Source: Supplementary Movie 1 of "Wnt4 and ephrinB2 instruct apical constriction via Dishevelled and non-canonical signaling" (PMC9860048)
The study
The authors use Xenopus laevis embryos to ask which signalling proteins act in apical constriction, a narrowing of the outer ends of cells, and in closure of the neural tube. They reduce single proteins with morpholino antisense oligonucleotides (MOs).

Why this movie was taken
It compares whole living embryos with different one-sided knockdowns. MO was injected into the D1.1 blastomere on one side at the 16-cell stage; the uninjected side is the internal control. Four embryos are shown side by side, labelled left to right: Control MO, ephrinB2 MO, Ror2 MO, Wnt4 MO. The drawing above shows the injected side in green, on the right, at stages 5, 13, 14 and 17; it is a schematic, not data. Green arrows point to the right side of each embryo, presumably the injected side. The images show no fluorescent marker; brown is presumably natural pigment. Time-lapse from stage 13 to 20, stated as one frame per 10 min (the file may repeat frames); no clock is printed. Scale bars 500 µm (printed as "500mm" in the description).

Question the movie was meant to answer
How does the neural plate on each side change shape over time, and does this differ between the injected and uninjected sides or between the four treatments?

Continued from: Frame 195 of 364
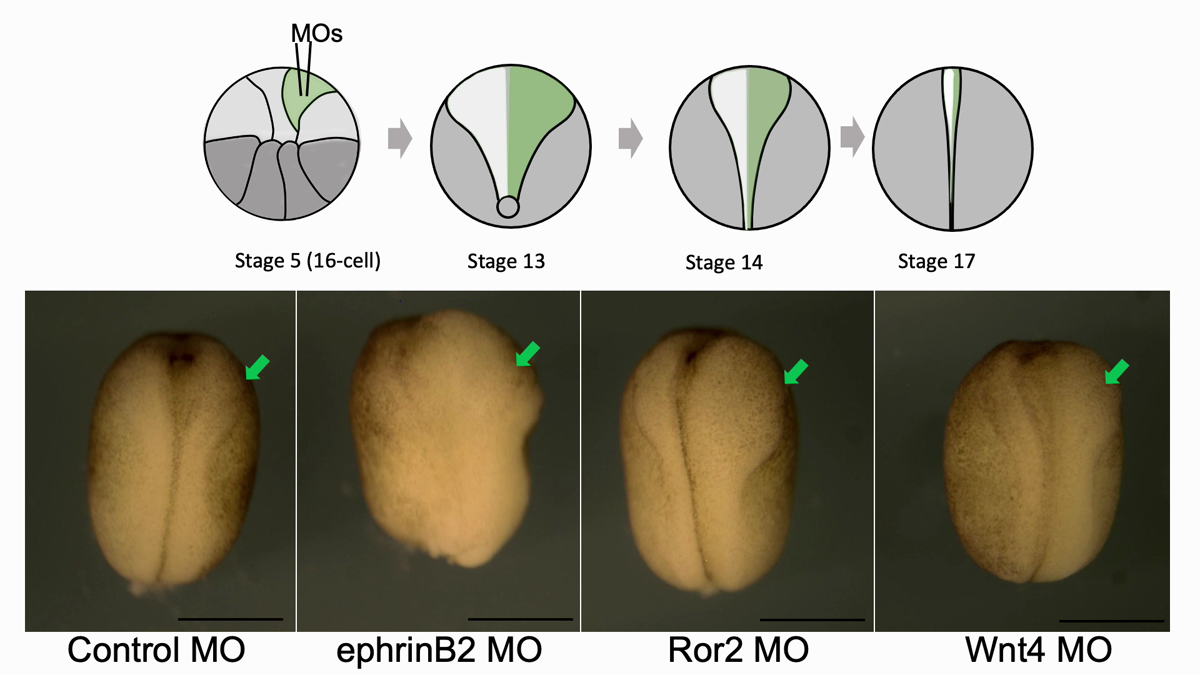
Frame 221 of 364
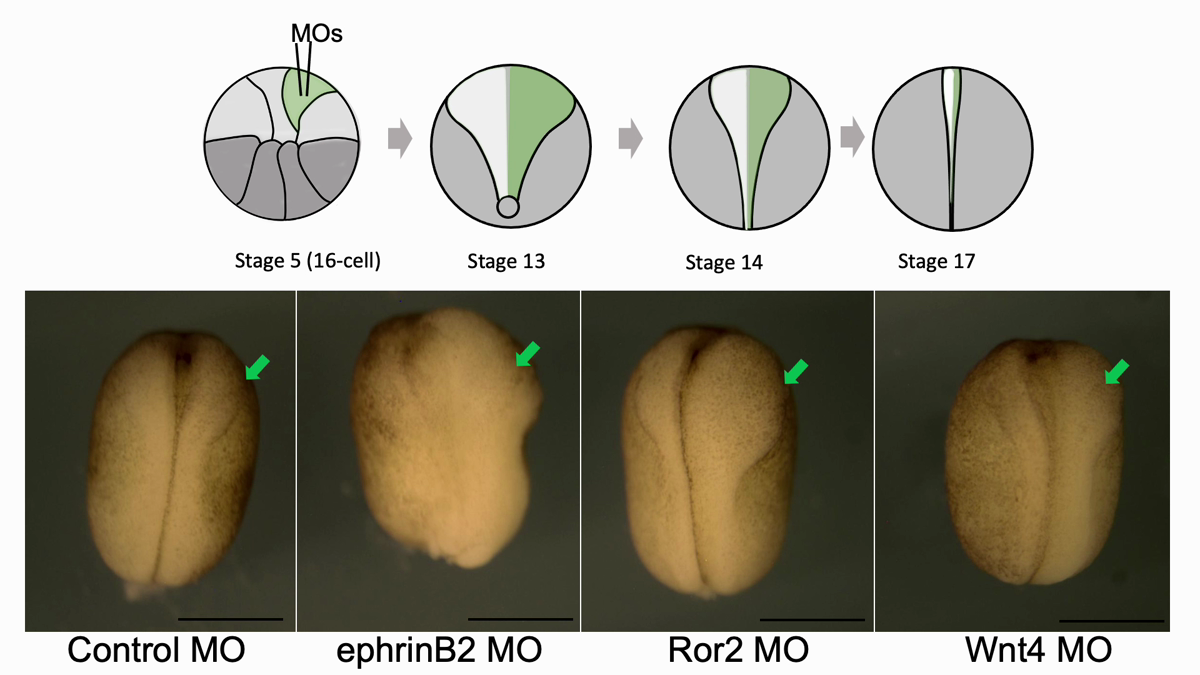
The control embryo is now closing in on itself at the head end. The two pigment spots behind its anterior ridge gradually draw together until they nearly merge, and the pigmented plate behind them narrows to a slim wedge running into a sharper midline groove. This fits apical constriction on both halves pulling the surface inward while the folds approach, although fold shadow adds darkness. Its uninjected fold edge looks crisper than its injected one, and its injected flank carries an oblique crease behind the head, so tilt or injection itself can produce a mild asymmetry, a caution for the other embryos.

In the Ror2 embryo the head streak narrows and the crease near the injected flank sharpens, but the surface between them stays broad with scattered pigment. As the control forms such a crease too, it probably marks the outer edge of the head and fold tissue, which can take shape while pigment condensation stays weak.

In the Wnt4 embryo, still more than two hours younger, the anterior patch becomes compact and dark beside the midline, while the injected half stays pale and smooth.

The ephrinB2 embryo is now folding on one side. A fold edge runs obliquely back from a pigmented notch at its uninjected anterior shoulder, with a darker wedge of plate narrowing between it and the midline. Its injected half stays broad and smooth, and its injected flank indents to about 55 µm.

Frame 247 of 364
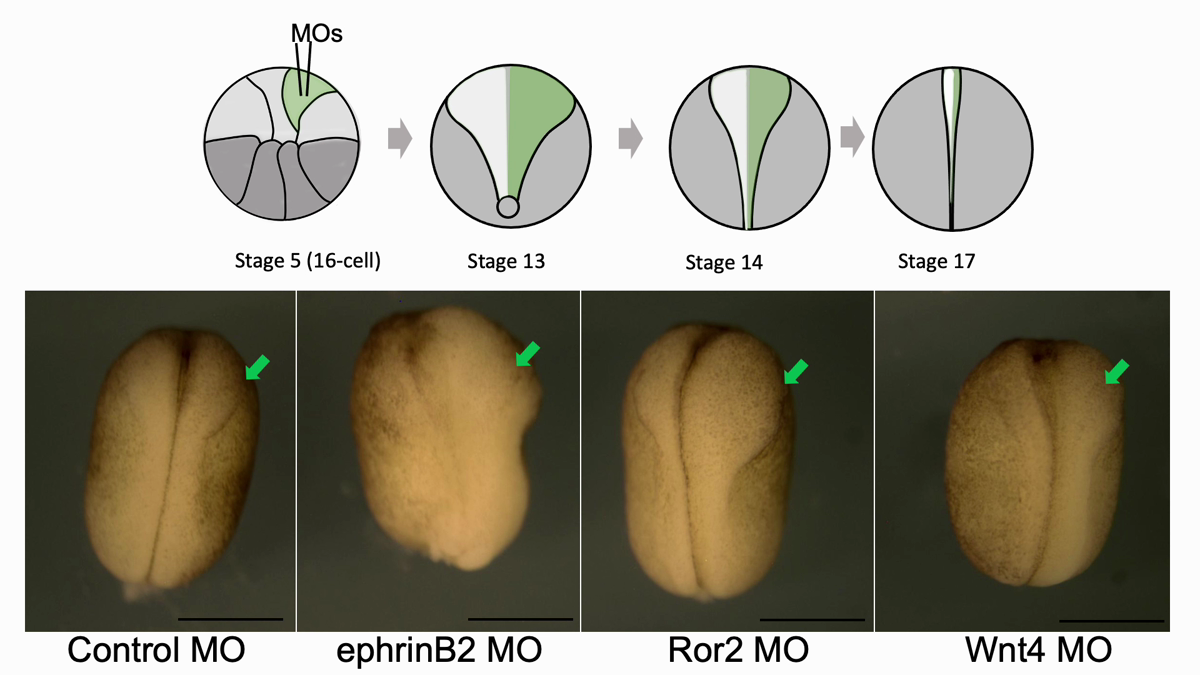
The control embryo is bringing its folds together along the head. Its two pigment spots and the wedge behind them narrow into one slim dark line continuous with the trunk groove, as expected if apices on both halves keep shrinking while the folds converge. I cannot see whether the folds have fused.

In the Ror2 embryo the anterior streak lengthens into a groove continuous with the trunk midline. The uninjected half of the plate has all but disappeared into this groove, which lies displaced toward that side, while the injected half still bulges broadly with scattered pigment out to its lateral crease. Those cells are therefore probably failing to constrict and converge as the opposite half does.

The ephrinB2 embryo sharpens its oblique fold edge behind the darker uninjected shoulder, and the pigmented wedge between that edge and the midline narrows, while the injected half stays smooth and pale. At the head the uninjected half has narrowed to roughly half its starting width and the injected half by only about a tenth, with little sideways shift of the midline, so general delay and roll are both poor explanations. The Wnt4 embryo's anterior patch tightens slightly, and its milder asymmetry persists.

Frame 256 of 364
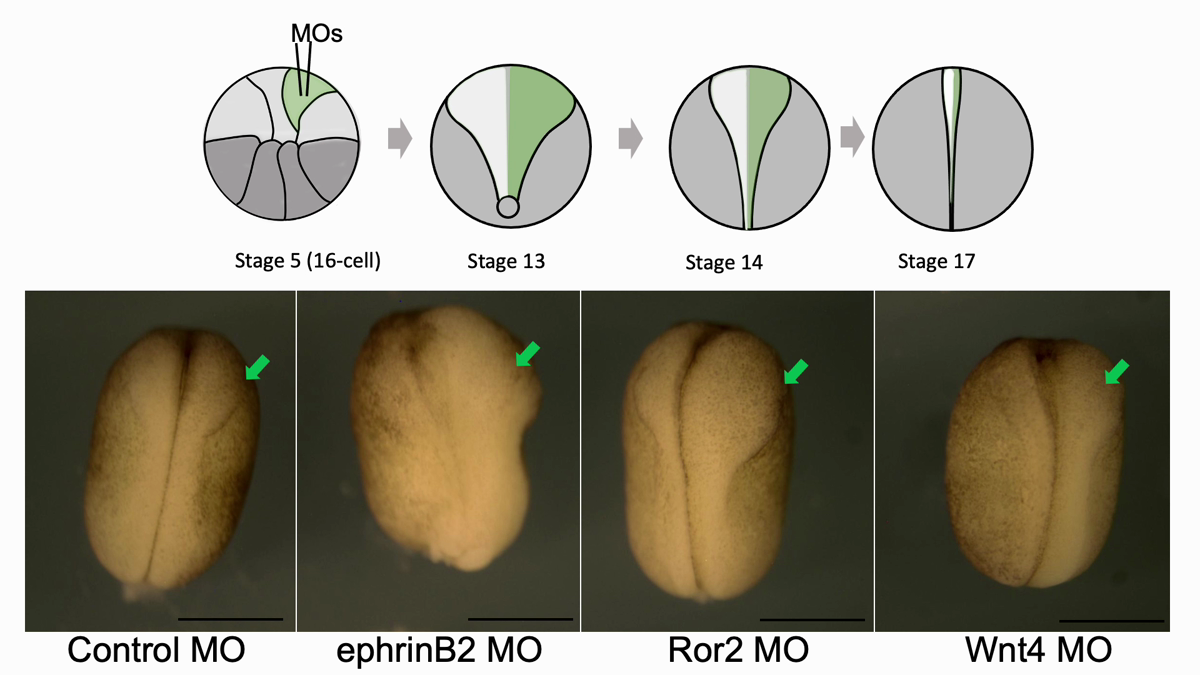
The control embryo continues to narrow its head groove, but only slightly. The dark wedge behind the anterior ridge becomes a little slimmer, and two fine pigmented lines still run side by side within it. These are probably the facing edges of the folds, with constricted cells between them, so the head looks nearly closed rather than sealed. Farther back the groove is already a single line, although a surface view cannot show whether the tissue beneath has fused.

The three knockdown embryos show no clear new shaping. In the Ror2 embryo the injected half stays broad, with pigment still scattered. The Wnt4 groove moves only slightly, and the ephrinB2 fold edge becomes marginally more distinct. The interval covers only two new exposures, about twenty minutes, so this does not mean folding has stalled; it shows that the existing asymmetries persist while the control edges closer to closure.

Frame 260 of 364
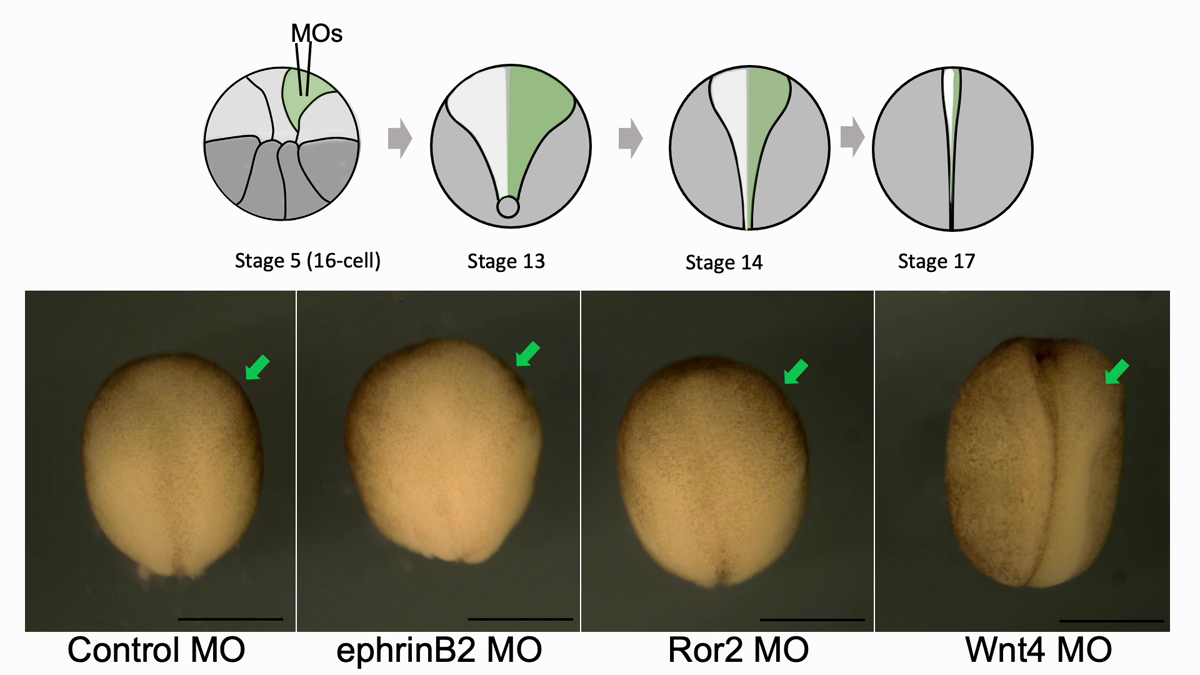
The control, ephrinB2 and Ror2 embryos have not unfolded. Their abrupt return to smooth, open plates, with the Ror2 blastopore notch visible again, matches the first frame, so these three recordings have restarted at about stage 13. Each ran through 60 exposures, about ten hours at the stated interval, somewhat long for stages 13 to 20 and perhaps reflecting cool conditions. The Wnt4 embryo is shown more slowly and is still at about seven hours of its own run, unchanged here, with its groove and pigmented anterior patch in place. It has been younger than its neighbours in every later frame so far, so part of its less advanced closure may be age.

The restart shows each embryo's total change. Before it, all three were longer than they are here, by a little over a fifth in the control and ephrinB2 embryos and about a quarter in the Ror2 embryo, and all were slimmer. Axial elongation, in other work driven largely by convergent extension, therefore went ahead even though the injected Ror2 and ephrinB2 halves stayed broad. That suggests a local defect in narrowing or apical constriction rather than general arrest, although the uninjected tissue could have driven the lengthening.

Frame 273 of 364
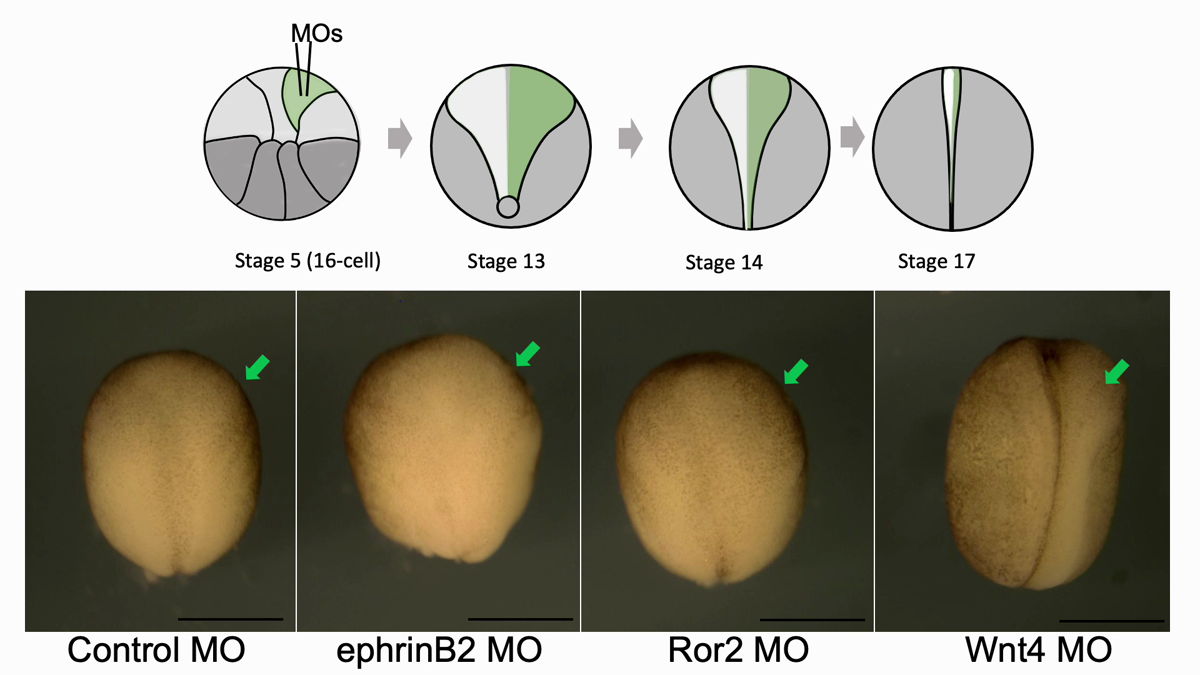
The three restarted embryos are again at the flat-plate stage, just beginning to lengthen: their anterior ends advance by roughly 20 to 25 µm with the tail ends nearly fixed. This matches what they did near the start. Since it is the same recording replayed, it adds no independent support for convergent extension or for a knockdown defect. Neither half of these plates has raised a fold or gathered pigment.

The Wnt4 embryo, still late in its own run, changes only slightly. Its head and trunk groove lies a little nearer the injected side and curves more, while the uninjected half keeps its broad pigmented surface. The tissue may still be bending or being pulled sideways as its halves shape unequally, but a small roll would look the same. Its injected half remains smooth and pale with a lateral ridge, so the asymmetry persists without showing whether the tube has closed.

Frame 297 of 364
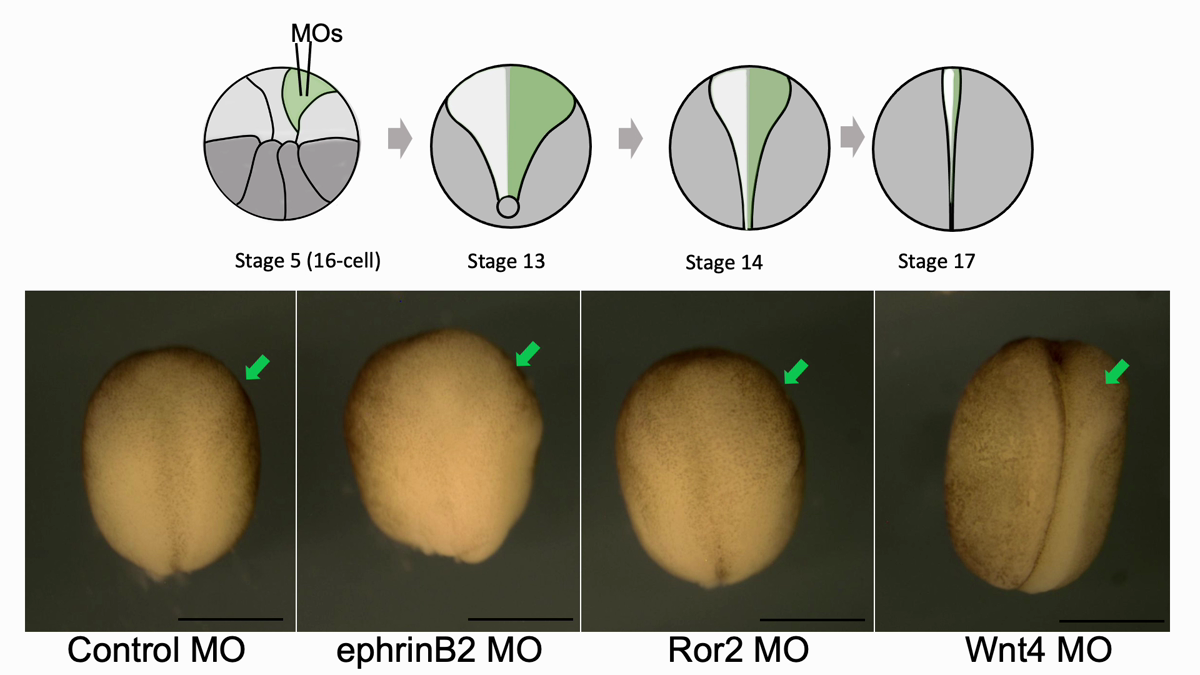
The Wnt4 embryo, the only one giving new information, is still changing shape slowly late in its run. Its posterior end extends by roughly 15 µm, and its groove shifts and bows a little more toward the injected side, gradually rather than in one jump. On the uninjected half, the fold has probably reached the groove, so the broad pigmented surface beside it may be mostly epidermis drawn in behind it. The pale strip on the injected half, between groove and lateral ridge, may then be plate that has not narrowed, with the ridge as its lagging fold. Neighbouring tissue converging unequally could bow the groove this way, though a slow roll could too, and without a marker I cannot identify these tissues.

The replayed control, ephrinB2 and Ror2 embryos again lengthen slightly with flat, open plates. The ephrinB2 injected flank indents further and the Ror2 midline streak sharpens near the tail, repeating what was seen before, so they add no new evidence.

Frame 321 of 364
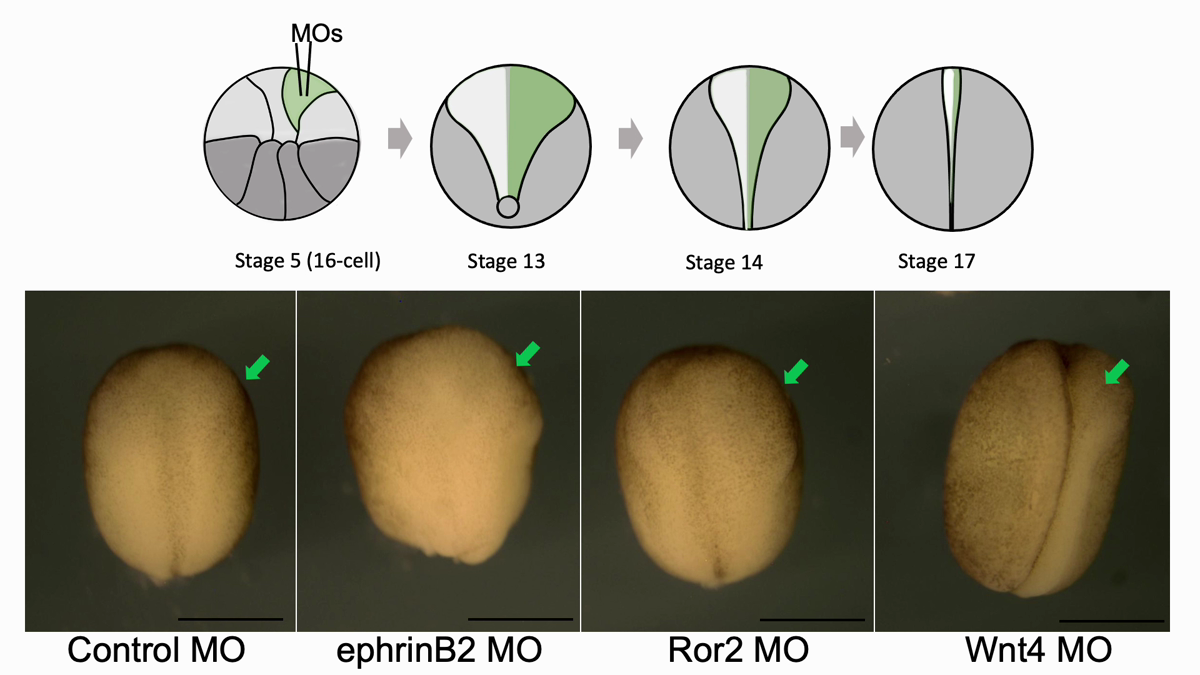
The Wnt4 embryo is still reshaping unequally: tissue on its uninjected half moves gradually toward the injected side, so the head and upper trunk groove shifts by roughly another 25 to 40 µm while its tail end shifts slightly the other way. The whole embryo also leans by three to four degrees, which explains about half of the shift at the head. Pigmented skin on the uninjected half moves some 45 µm at mid-trunk, but the injected flank only 10 to 15 µm, so the pale strip between is being compressed; a rigid roll alone would have carried both flanks alike. The uninjected fold keeps a smooth, sharp edge along the groove, whereas the injected half still shows a pale strip and a separate lateral ridge. If that ridge is the edge of the lagging fold, as I guessed, it has not clearly caught up. Apical area cannot be measured here.

The replayed control and Ror2 embryos again show sharper midline streaks, and the Ror2 injected flank begins to crease, while the ephrinB2 plate stays without a groove. These repeat their earlier behaviour and add no new evidence.

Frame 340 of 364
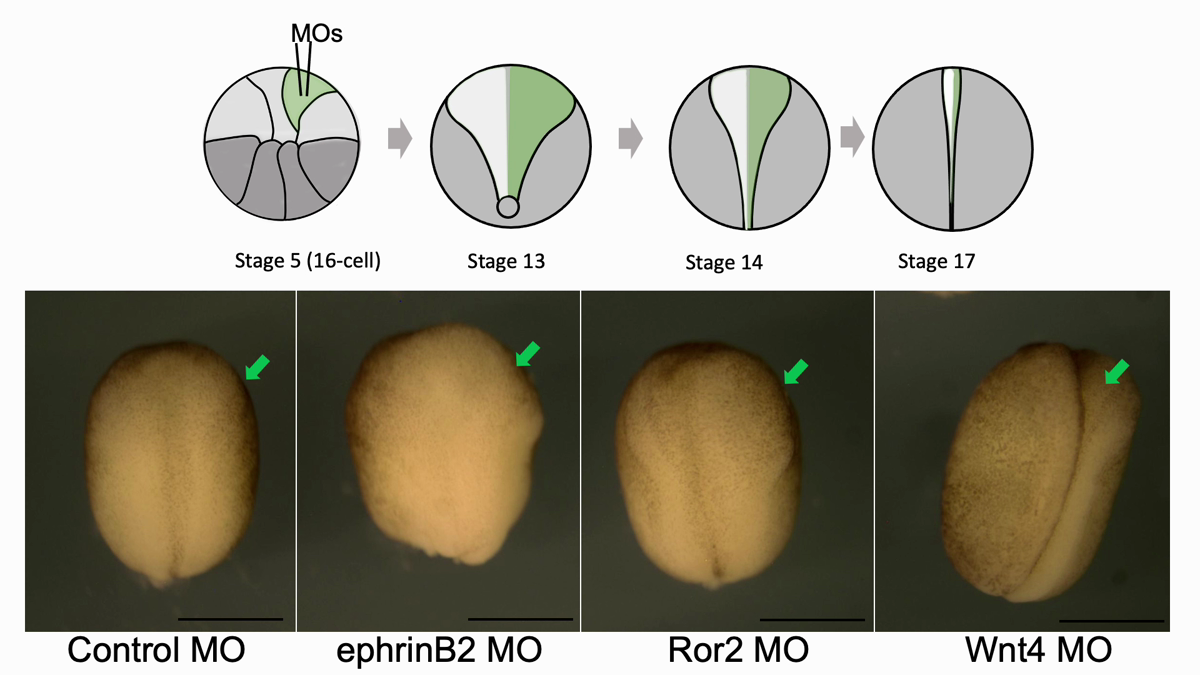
The Wnt4 embryo is still reshaping slowly, but much of its new movement now looks like the whole body turning. Its head-end groove moves roughly 50 to 65 µm toward the injected side while its tail outline swings about 10 to 30 µm the other way, gradually, as the body axis leans by four to five degrees. Turning in the plane accounts for about half of the shift at the head but little of it at mid-trunk. There the injected strip now moves along with the uninjected skin, by some 40 and 55 µm, and the injected flank follows by about 10 to 25 µm, which suggests that the embryo is also rolling about its long axis. More of the bowing I linked to unequal tissue convergence may therefore be rotation. A lengthening axis pulled unevenly by its two halves could also lean like this.

The uninjected fold still meets the groove as a smooth edge. The injected half's pale strip looks a little narrower but stays distinct from its lateral ridge; slight late narrowing or a roll could explain that. Complete closure cannot be judged.

The replayed Ror2 embryo again gathers anterior pigment mainly on its uninjected side and gains paired flank creases. The control midline streak and the grooveless ephrinB2 plate also repeat, adding no new evidence.

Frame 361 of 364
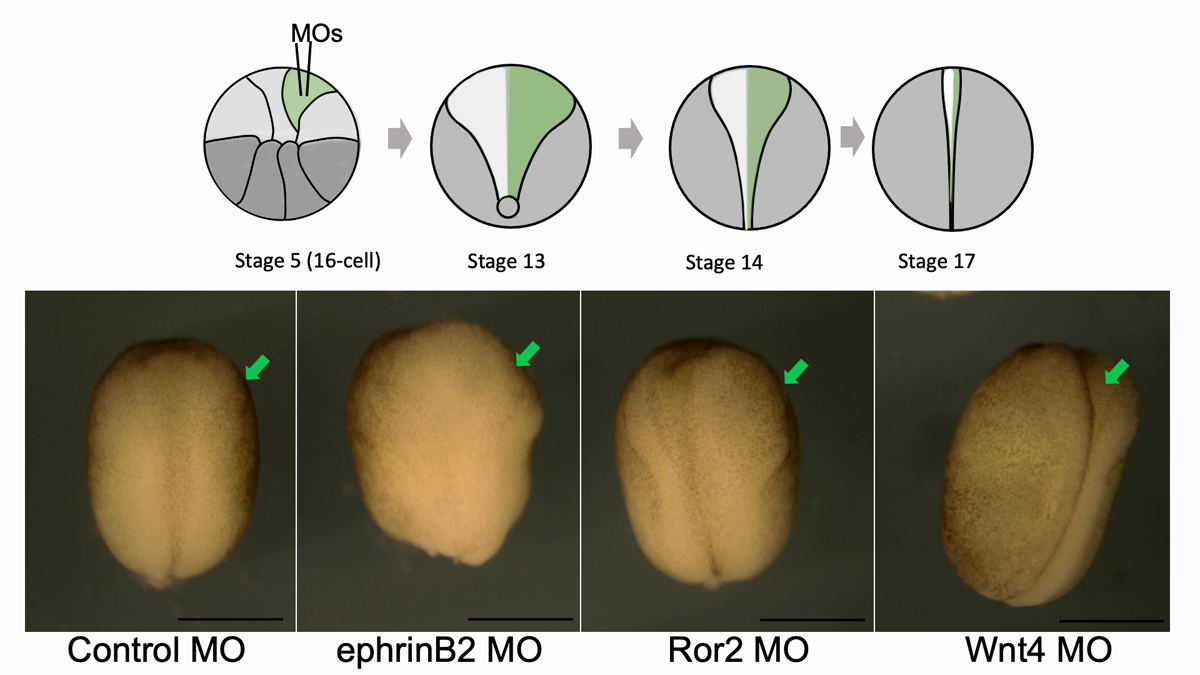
The Wnt4 embryo now seems to be rolling about its long axis. The groove moves gradually by roughly 30 to 60 µm toward the injected side along its whole length, while the outlines of both flanks stay fixed and the body no longer leans further. The pigmented skin of the uninjected half, the pale strip and the injected flank all shift the same way, most at the middle and least at the edges, as a turning cylinder would. The pale strip beside the groove narrows, but foreshortening on the side turning away would do that, so it is not evidence that the uninjected fold has advanced over it. The lateral ridge stays separate from the groove, so the injected half has probably not caught up, and closure beneath remains unseen.

The replayed Ror2 embryo again sharpens its uninjected flank crease and anterior streak, and the control midline its streak; neither adds evidence. Across the movie, the control narrowed almost symmetrically. The Ror2 and ephrinB2 injected halves stayed broad while their other halves narrowed, consistent with weakened apical constriction or convergence, whereas the Wnt4 difference is milder and most affected by rotation. Apical areas and replicate embryos would be needed to settle this.

